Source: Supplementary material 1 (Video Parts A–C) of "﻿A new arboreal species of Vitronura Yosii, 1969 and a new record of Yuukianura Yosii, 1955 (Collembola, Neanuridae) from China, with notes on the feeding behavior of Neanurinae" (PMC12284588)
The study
The authors describe springtails from China. They also keep Yuukianura szeptyckii in laboratory culture on moist peat soil (20 °C, 12 h light/12 h dark), offer yeast, oat flakes and slime mold (Physarum polycephalum), and observe its feeding.

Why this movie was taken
To compare feeding actions between springtails. By the caption, Part A is Yuukianura on yeast, Part B Orthonychiurus sp. on yeast, and Part C Crossodonthina sp. on slime mold. Yuukianura and Crossodonthina belong to the family Neanuridae; Orthonychiurus does not. The first frame is labelled Part A; the parts appear to follow one another, and the unlabelled last frame is probably Part C. These are close-up views of live, untreated animals in natural colour, with no fluorescent marker; living Y. szeptyckii is reddish-orange. Frame interval, playback speed and scale are not given.

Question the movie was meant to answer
How do the head, mouthparts and body of each springtail behave at the food, and do the three animals differ?

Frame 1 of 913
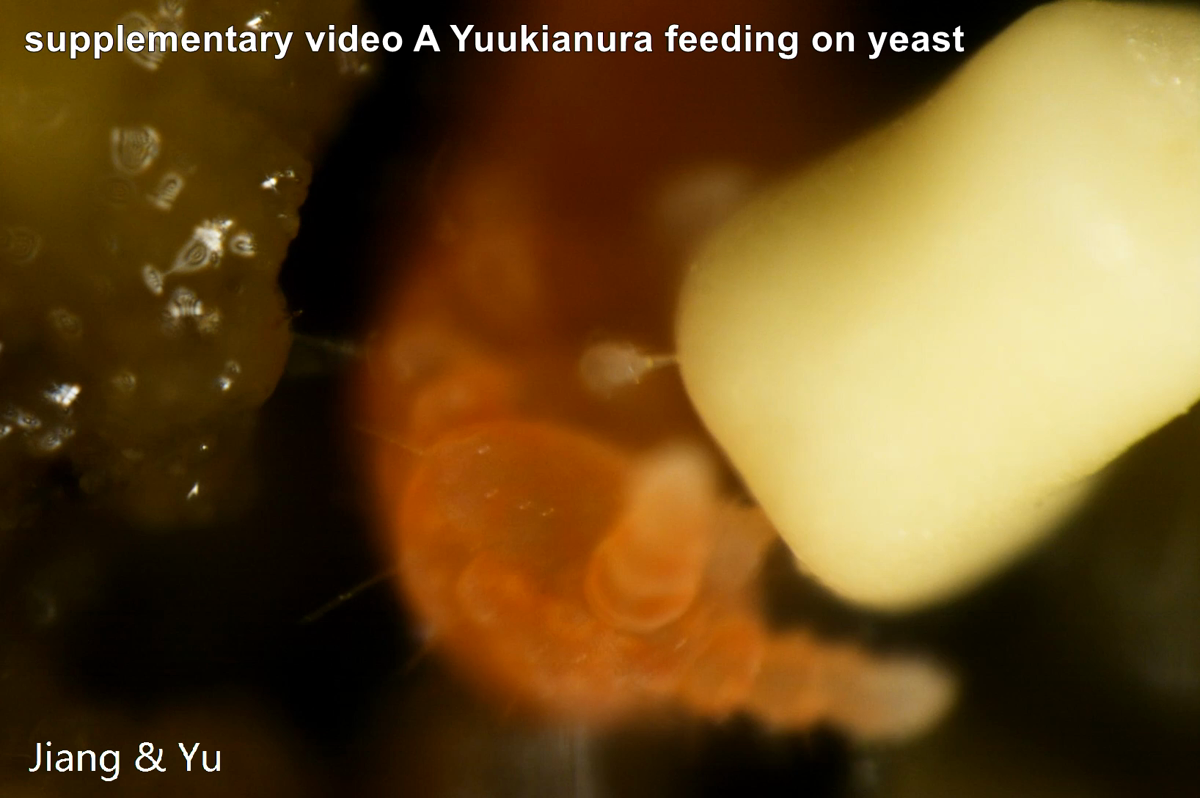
Yuukianura is a soft-bodied, slow-walking springtail whose head carries two short, segmented antennae and a mouth cone enclosing the mandibles and maxillae. In other work, Neanuridae are known to lack the grinding molar plate on the mandible, and many have slender, needle-like maxillae. They are therefore thought to pierce or scrape soft food and draw fluid in with a muscular pharyngeal pump. Onychiurids such as Orthonychiurus usually keep a molar plate and can bite off and grind particles. The movie sets these two designs side by side, asking whether head and body movements at the food differ, and whether a second neanurid on slime mold behaves like the first.

Here the Yuukianura has reached a pale yeast granule and appears to be at, or about to begin, feeding. Its head is brought down against the lower edge of the granule, with one blunt-tipped antenna held near the food and the other stretched out below it. A pale limb tip, probably a leg ending in its claw, touches the granule higher up and may brace the animal or steady the food. The mouth cone is probably the paler projection behind the nearer antenna, but its tip is hidden, so a single frame cannot show piercing, scraping or sucking.

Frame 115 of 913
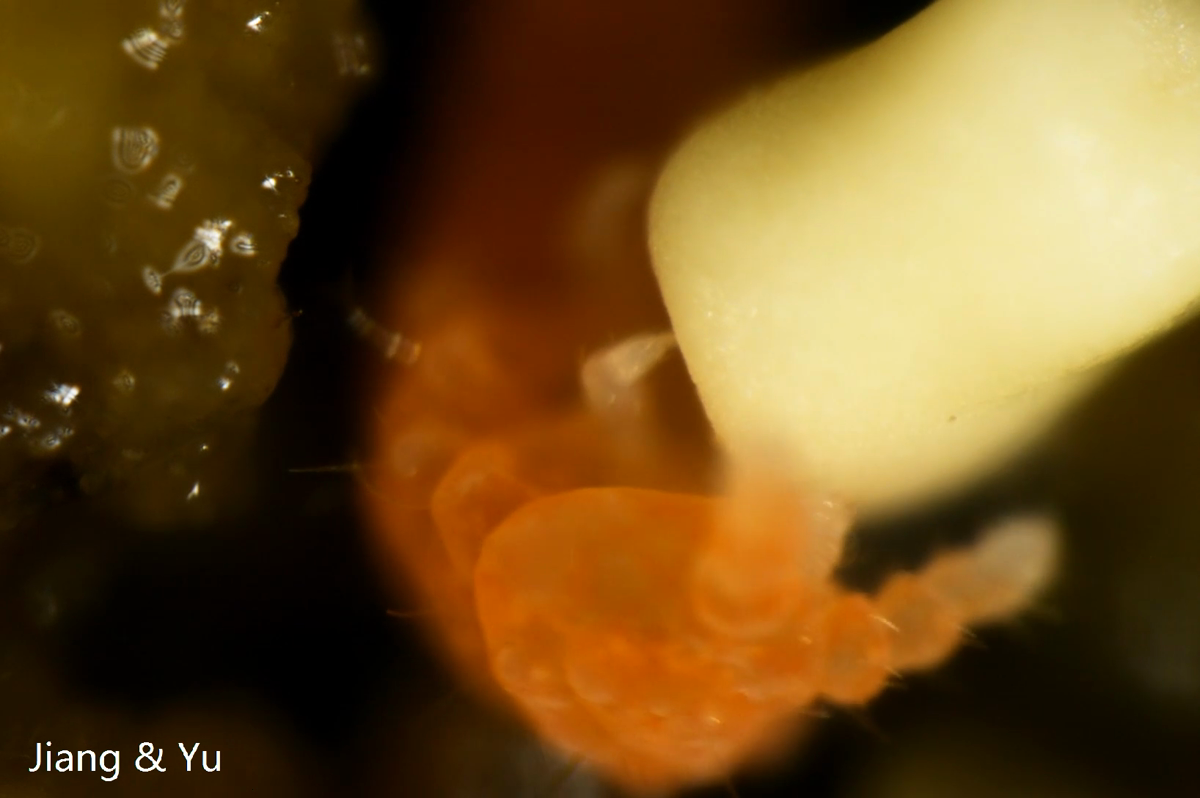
The Yuukianura works its whole head against the yeast in repeated cycles. The head thrusts quickly forward under the granule, then backs off more slowly, with strong thrusts near the start of the interval, about halfway through and just before its end. This stroke fits muscles of neck and trunk planting the mouth cone and then dragging it across the food. The pale, bristled front of the head, probably the mouth cone, ends against the granule beside the nearer antenna.

The granule reports where the force goes. It moves toward the animal's trunk by about a quarter of a head length, mostly while the head draws back (frames 15-30 and 77-95), and slips back a little during some of the pushes, while the nearby substrate stays still. The animal therefore tugs or levers its food more than it pushes it away. The mouthparts may hook the yeast, but a leg could do the pulling: its tip shifts to a lower hold at about frame 17 and then moves with head and granule.

The antennae swing with the head and may sample chemical and touch cues. No bite mark or detached particle is visible, and suction remains hidden.

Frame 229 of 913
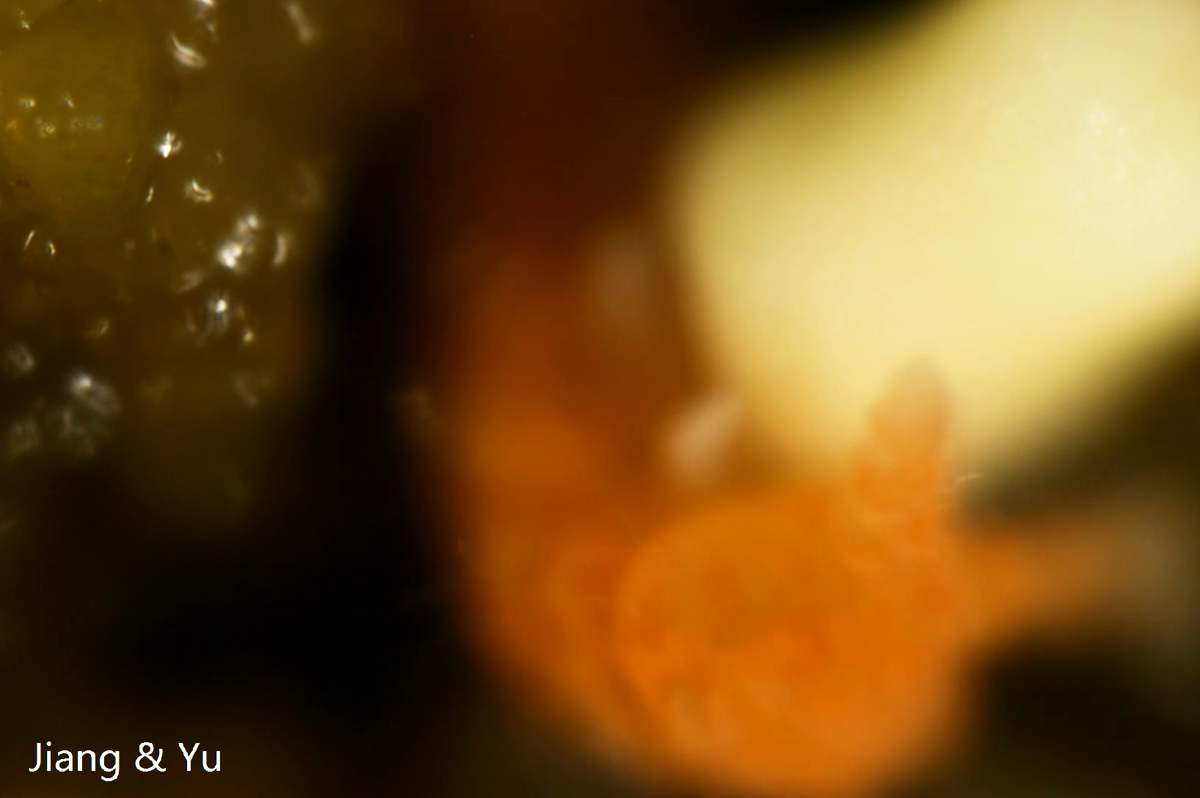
The Yuukianura goes through another cycle, and its two halves differ in speed: the head draws back over about 80 frames, then thrusts forward again in about 14. During the draw its pale, bristled front, between the antennal bases, moves from beneath the granule to its lower flank but stays close to the food, which strengthens its reading as the mouth cone. The head then swings back under the granule and ends clearly further in. Refocusing and a small shift of view blur the last moment, but the head's advance exceeds that shift.

Slow drag and fast return suggest that neck and trunk muscles pull the cone across the yeast under load, loosening cells, and then reset it at a fresh spot; the frames do not show which half takes up food. The granule now rocks only slightly and no longer follows the draw, so it has perhaps lodged against something or the mouthparts grip it less. The limb tip stays beside it, consistent with bracing.

The near antenna sweeps off the food and back over it, whereas the far one stays mostly clear, its bristled tip extended. Constant antennal contact therefore seems unnecessary. No bite or detached fragment is visible.

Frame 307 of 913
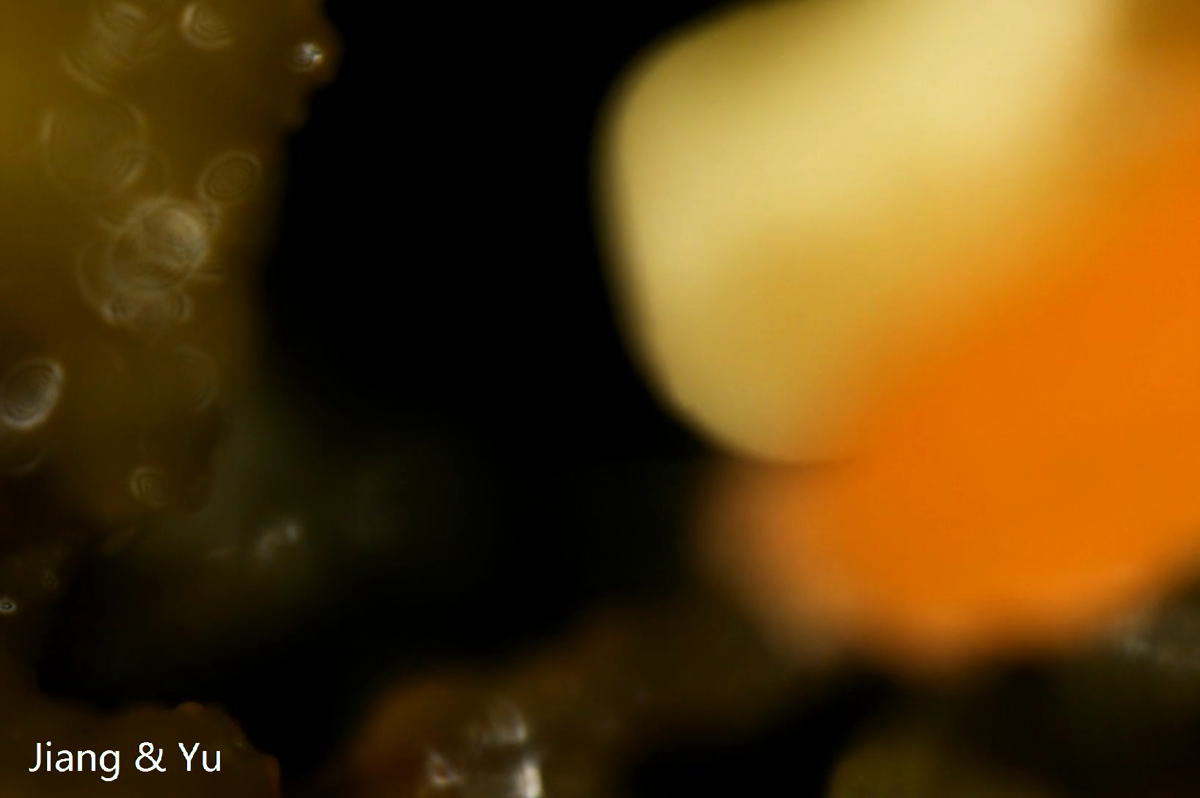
The Yuukianura leaves the spot it has been working and moves on around the yeast in surges, its flexible trunk curving along the granule's surface. The head first advances along the lower edge, backs off briefly, steps forward again and then rests against the food from about frame 261 to 287, perhaps sampling or feeding at a second place. It then leaves in one rush: the lobed, bristled segments follow the head out of view, and only a blurred hind part remains, probably the end of the abdomen.

Refocusing shows the pale limb tip is a leg with a curved claw, and more than one leg holds the granule. The feet stay at nearly the same places on the yeast while the trunk moves past them, so leg muscles are probably pulling the body forward over fixed footholds. The granule barely moves.

Small translucent points under the head touch the yeast before departure; they could be the mouth cone or the foot of a leg on the far side. The exposed surface shows no obvious bite, which fits scraping or fluid feeding but proves neither.

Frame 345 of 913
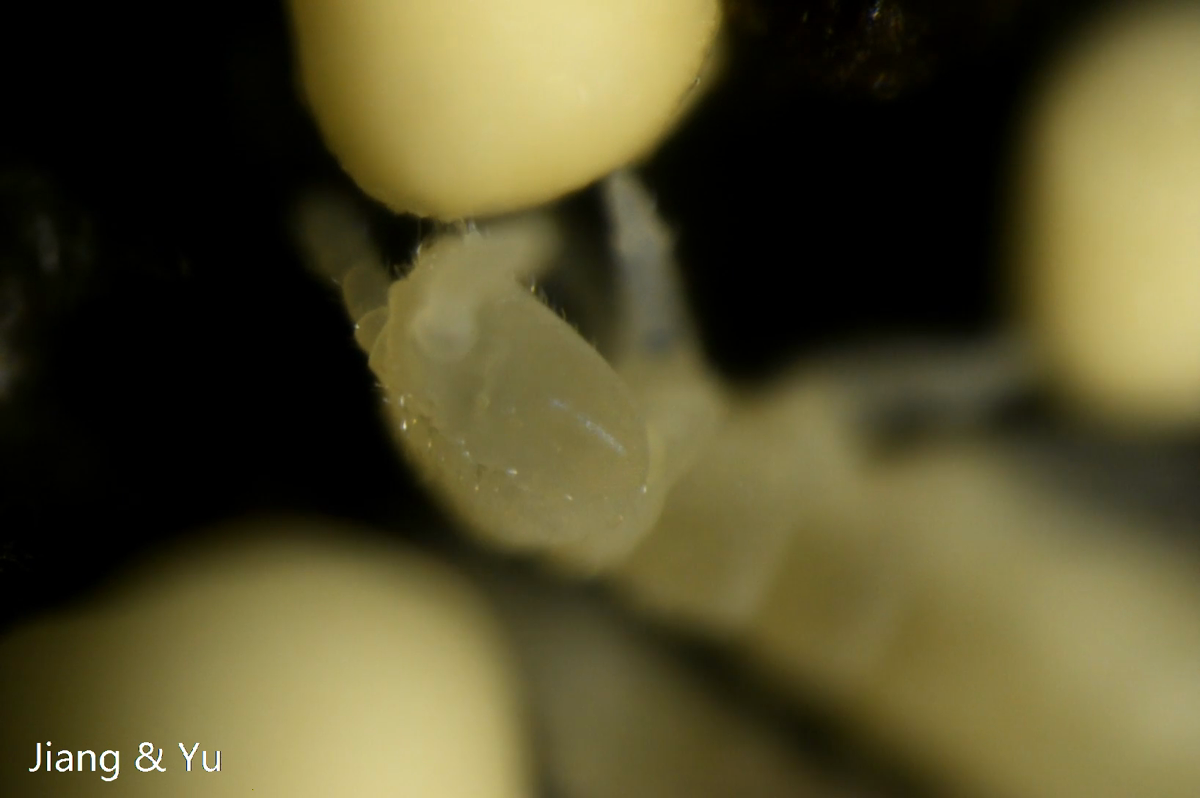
The movie cuts to a different animal, *Orthonychiurus*, named in the title, so nothing here continues the *Yuukianura*'s departure. Its pale, unpigmented, translucent body is typical of onychiurids, which mostly live in soil and lack eyes; they probably find food largely by touch and chemical sense.

The *Orthonychiurus* holds the front of its head against the underside of a yeast granule, and a leg reaches up to the same granule behind the head. Another, blurred, limb extends toward a neighbouring granule. One antenna lies beside the contact; the pale projection on the other side springs from a round base on the head, so it is probably the second antenna.

The animal already shows a stroke. Just after the cut its head jumps quickly toward the yeast, rolling the second antenna partly behind it, and then backs away slowly for the rest of the interval. The raised leg and granule stay still, while the trunk shifts with the head. This slow-back, fast-forward pattern resembles the *Yuukianura*'s, in smaller form. No mandible motion or bite is resolved. At the end a blurred, pale body appears beside the trunk, probably another springtail arriving.

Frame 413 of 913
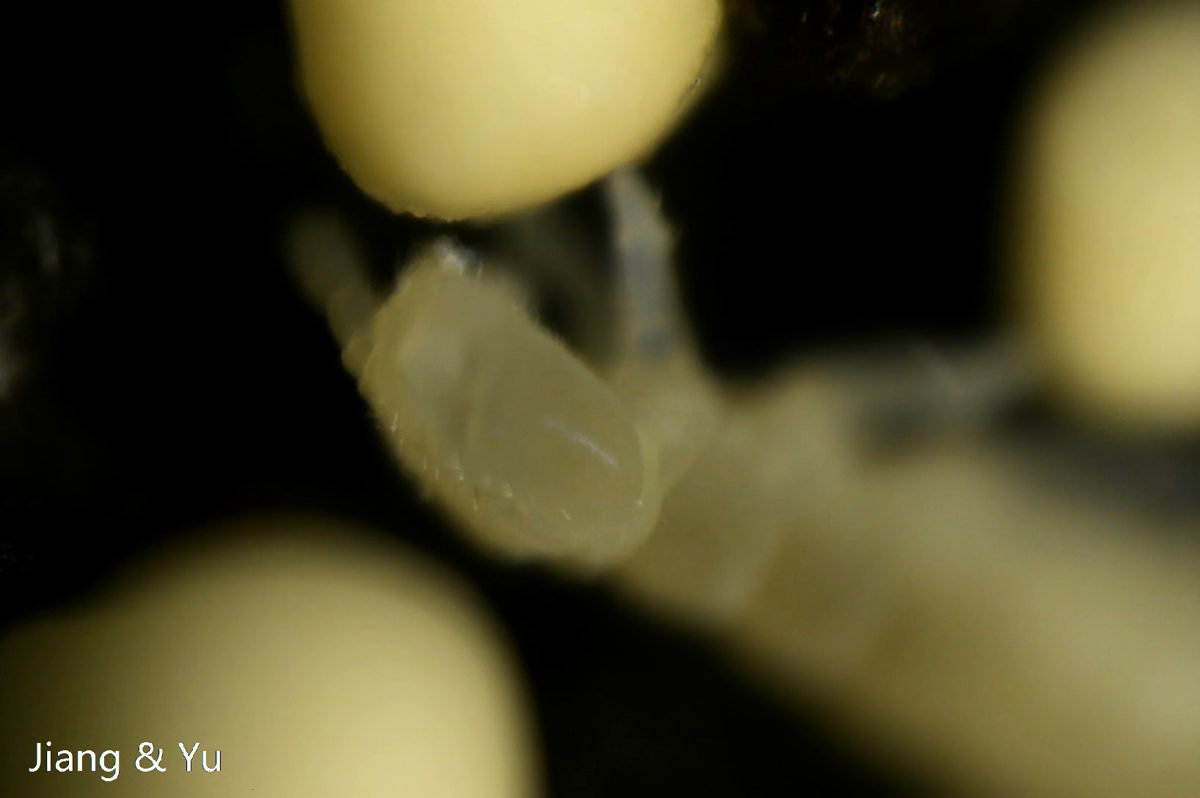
The *Orthonychiurus* keeps feeding while a blurred, pale animal, probably another springtail, crawls past beneath it. As the passer-by slides under the head and trunk, the feeder's body shifts backward and its head jerks toward the yeast twice, the second time strongly (frames 363-365). A nudge or a touch response could explain the shift, but the feeder neither flees nor lets go: its raised leg keeps the same hold on the granule.

Once the visitor has moved off, the head backs away from the yeast slowly for more than 40 frames, while the mouth stays at or near the food, and then drops, opening a clear gap. The trunk moves in the same direction over a shorter distance, so trunk and legs probably rock the whole forebody while the neck adds to it. The sequence is again slow withdrawal, this time ending in a full release.

As the head drops, the second antenna and its pale round base blur, so the head has probably tilted out of focus. The granule stays still and shows no clear bite. A long, slow pull before release could drag the mouthparts across the yeast, or let hidden mandibles work; neither is resolved.

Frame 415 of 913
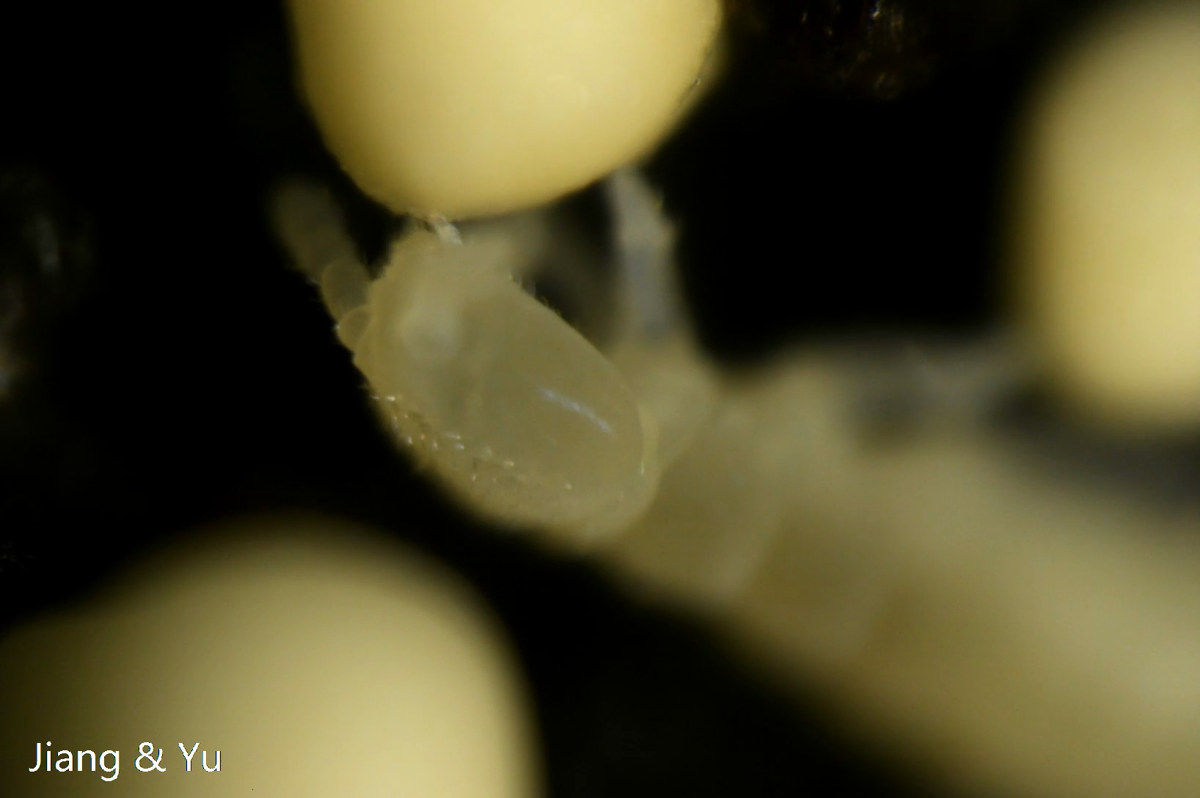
The *Orthonychiurus* brings its mouth back to the yeast almost at once, so the drop seen before was a brief release rather than the end of feeding. Within two frames the whole head lifts and closes the gap. The raised leg and granule stay put, but the front of the trunk moves the same way by rather more than half the head's distance, so the stroke is not made by the neck alone: trunk and leg muscles probably rock the forebody over fixed feet. It completes a cycle of slow withdrawal and fast return, like the *Yuukianura*'s but smaller.

A small, pale, bristly tip on the front of the head meets the granule first. The near antenna arises separately from the side of the head and swings outward, clear of the contact, so this tip is more likely part of the mouth region, perhaps the lip or protruding mouthparts. The return could begin another bite, but neither mandible movement nor a detached fragment is visible.

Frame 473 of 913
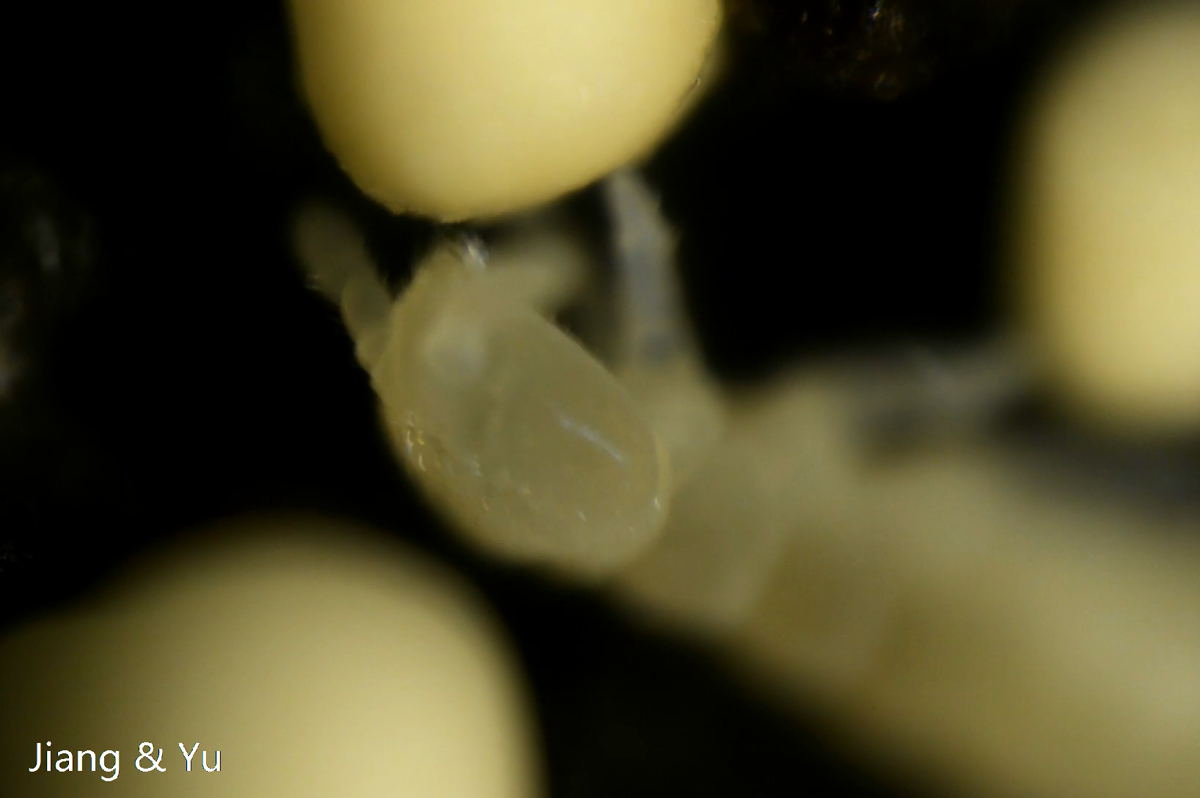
The *Orthonychiurus* runs through two feeding cycles. With its mouth at the yeast, the head backs away slowly, drops and opens a gap near frame 441, and is back at the food by the next sampled frame. It then backs away slowly again and ends the interval in a second, wider release. Together with the earlier strokes this makes a repeated pattern of slow draw, release and fast return, now at roughly 30 frames per cycle, shorter than before.

The raised leg keeps its place on the granule while the front of the trunk follows the head over a shorter distance, so body and neck probably share the stroke. Mandibles could be working while the mouth is drawn along the yeast, with the release allowing swallowing or repositioning.

The blunt projection on the leg side lengthens and sharpens, opposite the known antenna, which supports its reading as the second antenna. The bristly tip lies between the two and retreats with the head, which strengthens its reading as mouth region. The granule neither moves nor shows an obvious bite, so biting remains inferred.

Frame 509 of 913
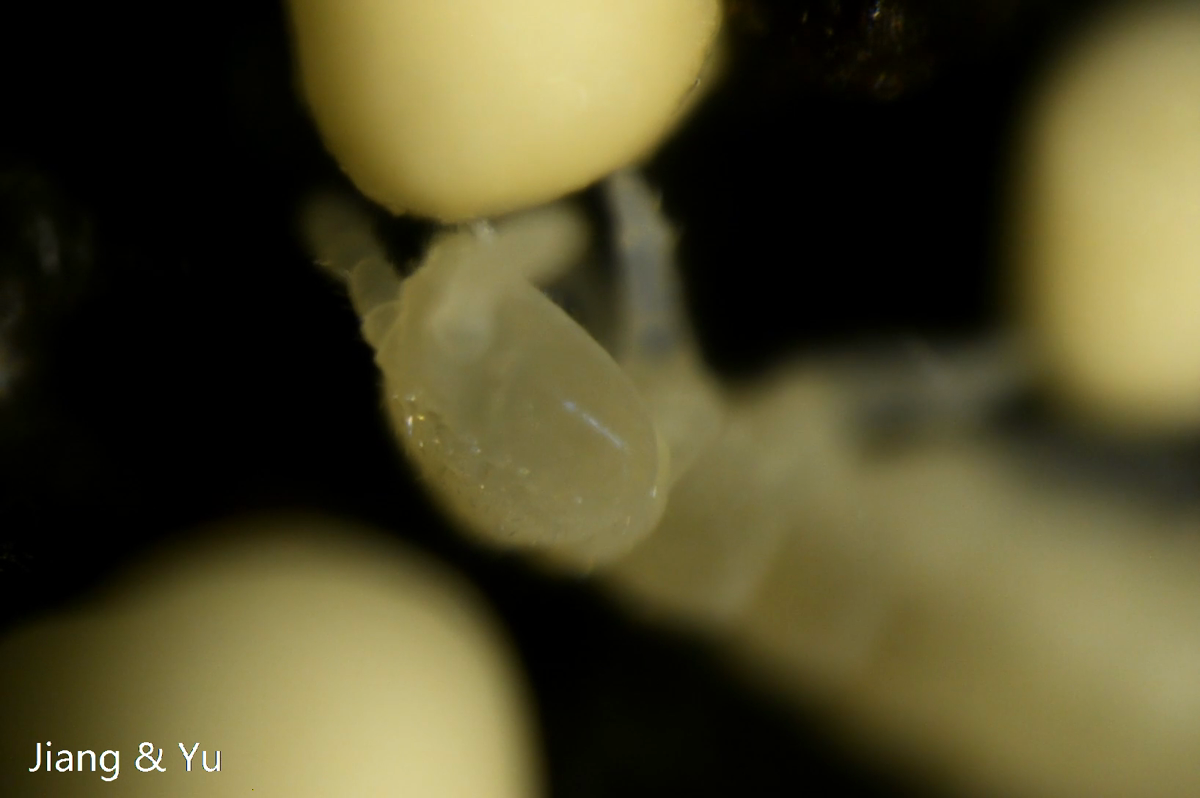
The *Orthonychiurus* again returns its mouth to the yeast within two frames of withdrawing, then keeps it there. The small bristly tip stays at or very near the same spot, and for about the first half of the interval the head holds fairly still. It then backs slowly away from the granule, the same slow draw that came before each earlier release. Contact broken by brief releases is now a recurring cycle, which supports a bite-and-reset or drag-and-reset action, though its timing is uneven.

Late in contact the head also tilts a little: the second antenna comes to lie more clearly across the front of the head while the mouth tip holds its place. The front of the trunk settles back with the head, while the raised leg keeps its hold, so neck and body muscles probably change the angle of the mouthparts together. Neither antenna needs to press steadily on the yeast.

The granule neither rocks nor shows a clear bite, unlike the *Yuukianura*'s shifted granule. That suggests gentler force or a better-anchored granule, with any biting done by mandibles hidden inside the head.

